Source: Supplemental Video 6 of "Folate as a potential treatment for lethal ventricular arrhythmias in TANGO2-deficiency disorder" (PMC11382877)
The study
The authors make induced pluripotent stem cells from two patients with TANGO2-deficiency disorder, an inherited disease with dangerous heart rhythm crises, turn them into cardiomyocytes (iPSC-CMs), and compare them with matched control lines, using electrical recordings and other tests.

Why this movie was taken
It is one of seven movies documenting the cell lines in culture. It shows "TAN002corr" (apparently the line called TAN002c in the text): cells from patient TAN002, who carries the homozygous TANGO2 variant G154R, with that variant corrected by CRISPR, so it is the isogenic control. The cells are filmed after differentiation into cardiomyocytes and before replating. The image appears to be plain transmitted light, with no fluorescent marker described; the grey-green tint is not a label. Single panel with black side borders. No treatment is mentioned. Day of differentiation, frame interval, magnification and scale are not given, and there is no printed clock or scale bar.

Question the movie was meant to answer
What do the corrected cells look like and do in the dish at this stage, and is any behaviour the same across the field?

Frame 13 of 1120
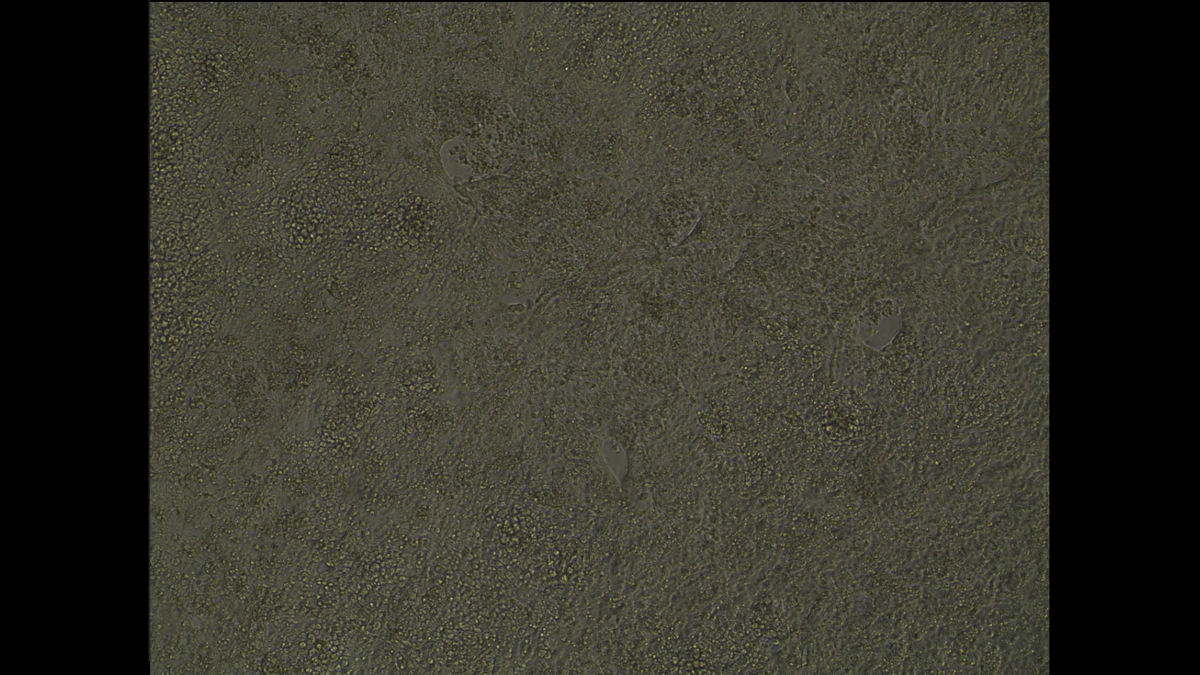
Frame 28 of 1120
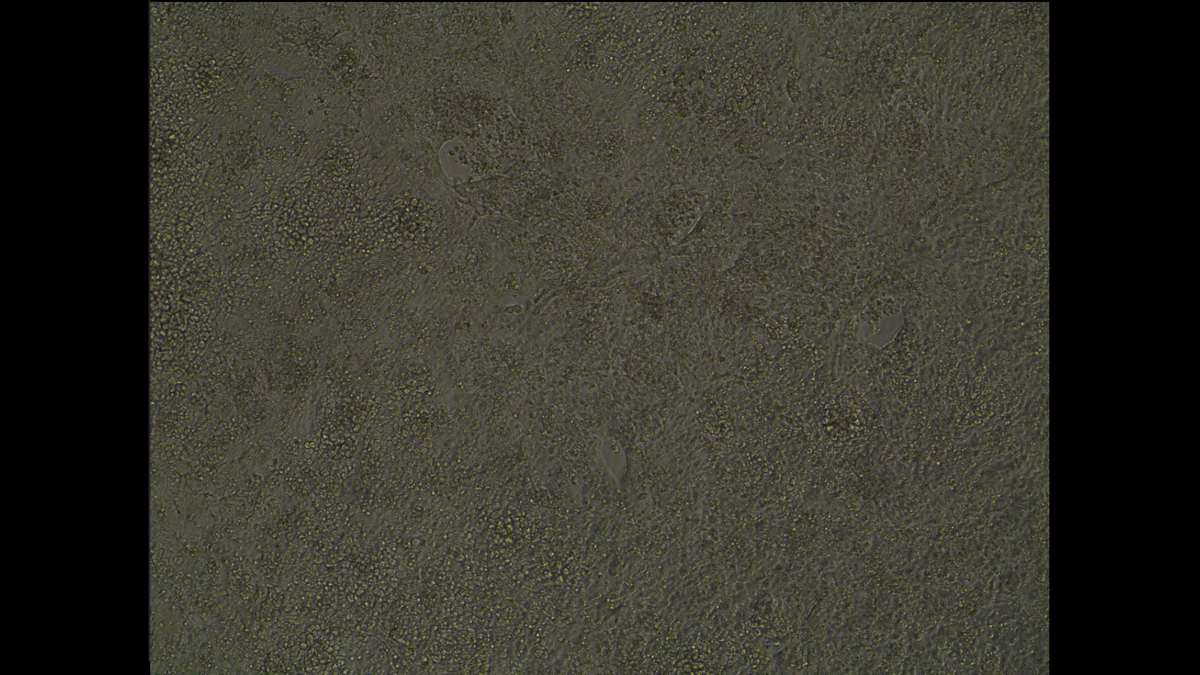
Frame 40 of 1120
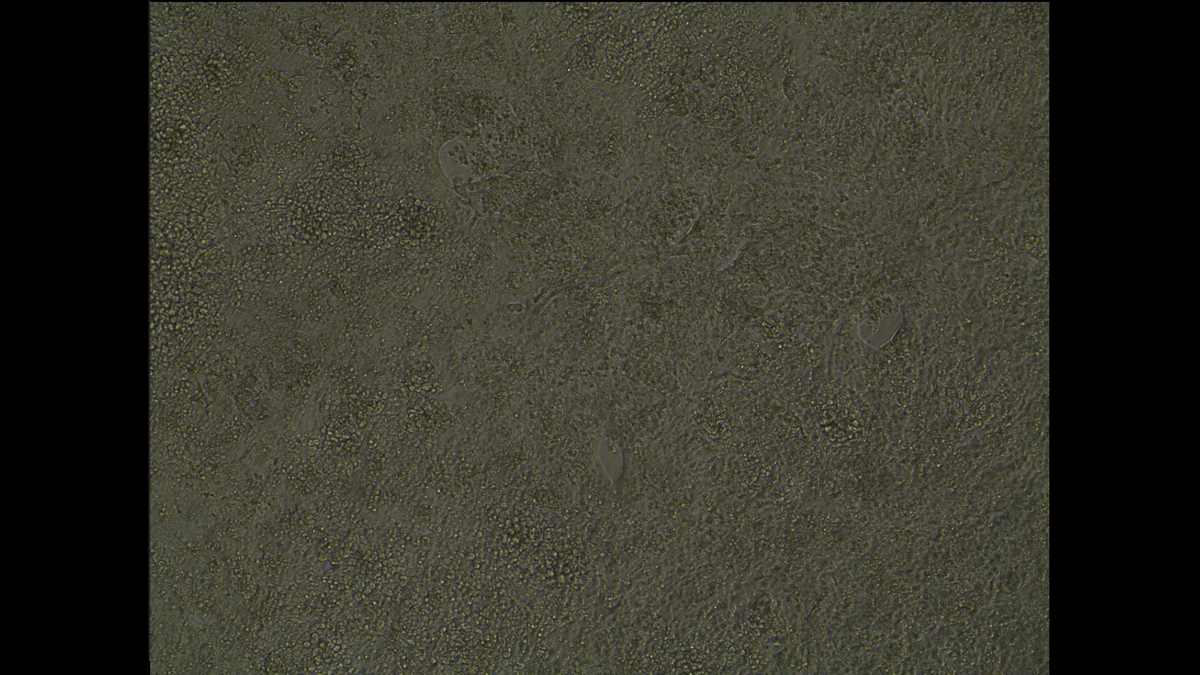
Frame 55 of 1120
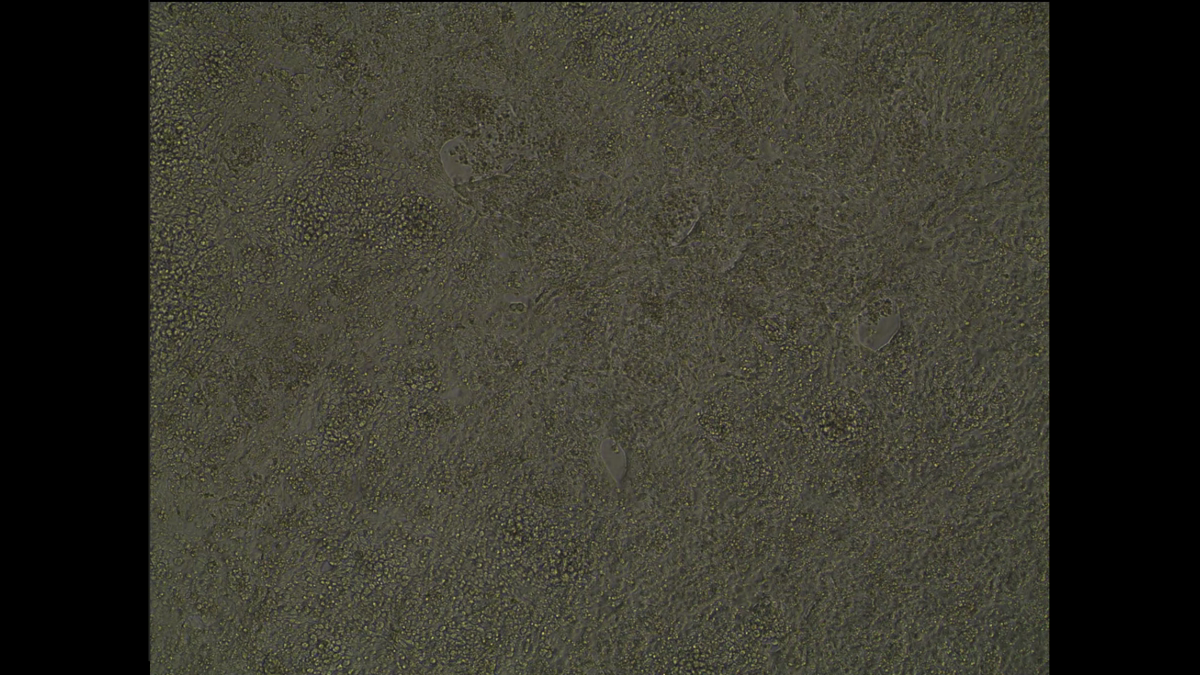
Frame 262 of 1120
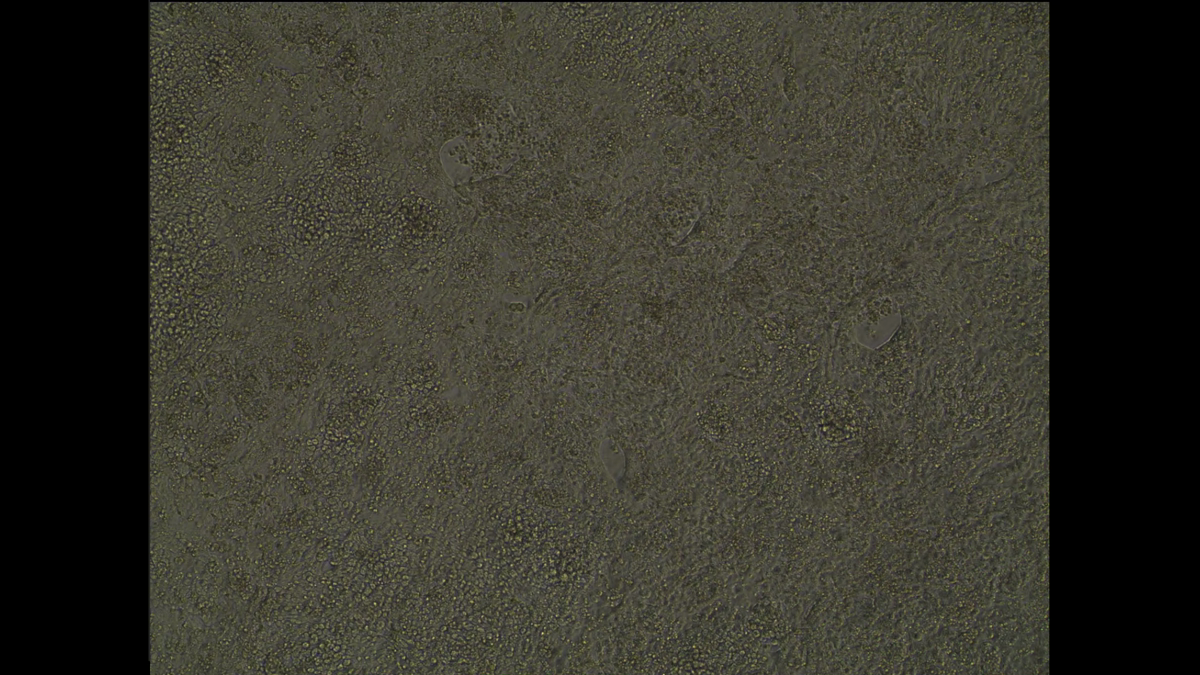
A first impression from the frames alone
Stable two-beat alternation on the far side, downstream of a regular cluster side. The notes measured a steady cluster-side period of about 54 frames, while far-side intervals alternated at about 48 and 59. The kymograph, drawn through the tissue below the far gap, also shows sudden steps whose spacing looks alternately long and short across the movie. With the clusters at a matched stage, the far gap is drawn toward mid-sheet at frames 262, 799 and 1012 but not at 427 and 634. Relative to frame 262 these are about 10 and 14 beats away (even) versus 3 and 7 (odd), as a true alternation predicts. Calcium and conduction alternans are known in rapidly driven cardiac tissue. Spatially confined alternation without pacing, in an isogenic control, would matter for how arrhythmia readouts from patient lines are judged. The main rival is sampling: the picture renews only about every seven frames, close to half-integer with the beat, so aliasing could mimic or exaggerate alternation. It should then affect both sides of the sheet.

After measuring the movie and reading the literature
Half a heart-cell sheet alternates, half beats evenly
In one unpaced sheet of gene-corrected human heart cells, one side contracts at even intervals while about half the field alternates long and short intervals, starting where the contraction wave turns a corner; why every second wave is late there is untested.

The first reader suspected that the far side of this sheet of gene-corrected heart cells beats in a two-beat pattern while the cluster side is even. In this one movie that is right.

The file shows a new picture only every seven frames, so I removed duplicates and tracked tissue motion in the 160 distinct pictures. The left side beats every 54 frames. Below the far gap intervals run 58, 49, 58, 48 to the end; just past the turning point they run 63, 46, 62, 44. At five places past that point the alternation holds in 18 of 18 successive beats, at three smoothing levels; at an upstream spot it is at chance. Of 780 usable grid points, odd waves are more than two frames late at 286 and early at 40. The half-frequency signal is nearly absent on the left, where motion is larger, and a strictly periodic signal sampled at the same instants does not produce it.

The contraction wave crosses from the left, turns up at the right and travels back along the top, reaching the far side of a diagonal line just as the next wave reaches the near side. The delay is largest at the inner end of this line, 9 frames, and 4 to 5.5 further on. Strength hardly alternates elsewhere, so the effect is mainly one of arrival time.

Two results complicate the story. A thin strip below the turning point alternates the opposite way, by 1 to 3 frames, and I cannot explain it. And the idea that odd waves take a detour from below is only partly supported: even waves cross the pocket in one direction in 12 of 12 analysis settings, but the odd direction is poorly defined in 6 of 12, and beat by beat it vanishes at the lightest smoothing.

Seen, then, are a regular drive, a turning wave, and alternation starting near its pivot. Untested is why. Incomplete recovery at the pivot is my inference; without voltage or calcium, alternating action-potential duration cannot be separated from alternating block, and self-sustaining reentry is not shown.

The pattern appeared in none of four other movies, two irregular and two slow. It says nothing about the gene correction. The paper uses the videos only to show spontaneous contraction; its regular recordings of this line come from reseeded cells. Spatially limited period-2 rhythm is known in paced cultured tissue, and drug-induced alternation in human iPSC cells. This is an unpaced human case of that known kind.

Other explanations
1. Sampling or duplicate frames, under 0.02: absent from the larger left-side motion; parity is fixed while the sampling phase drifts 0.32 picture per beat; the synthetic control fails to give it.
2. Alternating action-potential or calcium duration in pivot or far cells as the primary fault, about 0.2: strength barely alternates outside the pivot, which argues against a far-field strength alternans, but alternating duration at the pivot could cause the delay. Not separable here.
3. A second pacemaker on the far side locked to the left, about 0.06: the continuous wave path and near-constant delay along it argue against it; not directly tested.
4. Passive mechanical pulling, about 0.07 as the cause of local route and strip timing: plausible near the pivot, where signals are weak, and supported by the smoothing dependence. It cannot readily impose 48/59 intervals on half the field from a regular neighbour.
5. A large off-field rotor setting the 54-frame drive: cannot be excluded; it concerns the drive rate, not the alternation.

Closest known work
Nearest opened: PMC11458432, cultured primary cardiac tissue with period-2 calcium alternans under rapid pacing, some places alternating and others not, found by an f/2 Fourier peak. Same: spatially limited period-2. Differs: paced, calcium duration rather than arrival time, primary cells rather than human iPSC cells.
PMC4829862 (opened): neonatal rat monolayers and models, islands of alternans at 3.5 Hz pacing leading to wavebreak and reentry; spontaneously active cultures excluded.
PMC11666346 (opened): human iPSC cardiomyocytes, isoproterenol-induced alternation of contraction and calcium strength, including spontaneous beating; passages read show no border or timing alternation.
PMC7070090 and PMC4452796 (abstracts in search only): spontaneous re-entrant waves in human iPSC rings and rat monolayers.
From memory, unverified: period-2 'complex-periodic' spiral waves in rat cultures; my search did not return it.
Left as new: in one unpaced, drug-free human iPSC sheet, arrival-time alternation confined to about half the field and starting at the pivot of a turning wave.

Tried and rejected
Aliasing and duplicate frames (rejected). Slipping parity (rejected). Alternation on the cluster side (not found; one left-cluster spot was noisy from tracking outliers, a check, so left-mid is the reference). Alternating strength as the main effect (rejected outside the pivot). Opposite sign of delay in the upper sheet: a beat-labelling effect, gone when the wave is followed past one cycle. The opposite sign in the strip below the pivot is NOT explained this way and stands. A 56-degree route switch, first taken as firm: weakened, because the odd direction is poorly fitted in 6 of 12 settings. Raw far-gap pictures at matched phase showed no difference obvious by eye, so the reader's visual gap evidence is weaker than the tracking. Two scripts failed and one region in a check gave non-finite values.

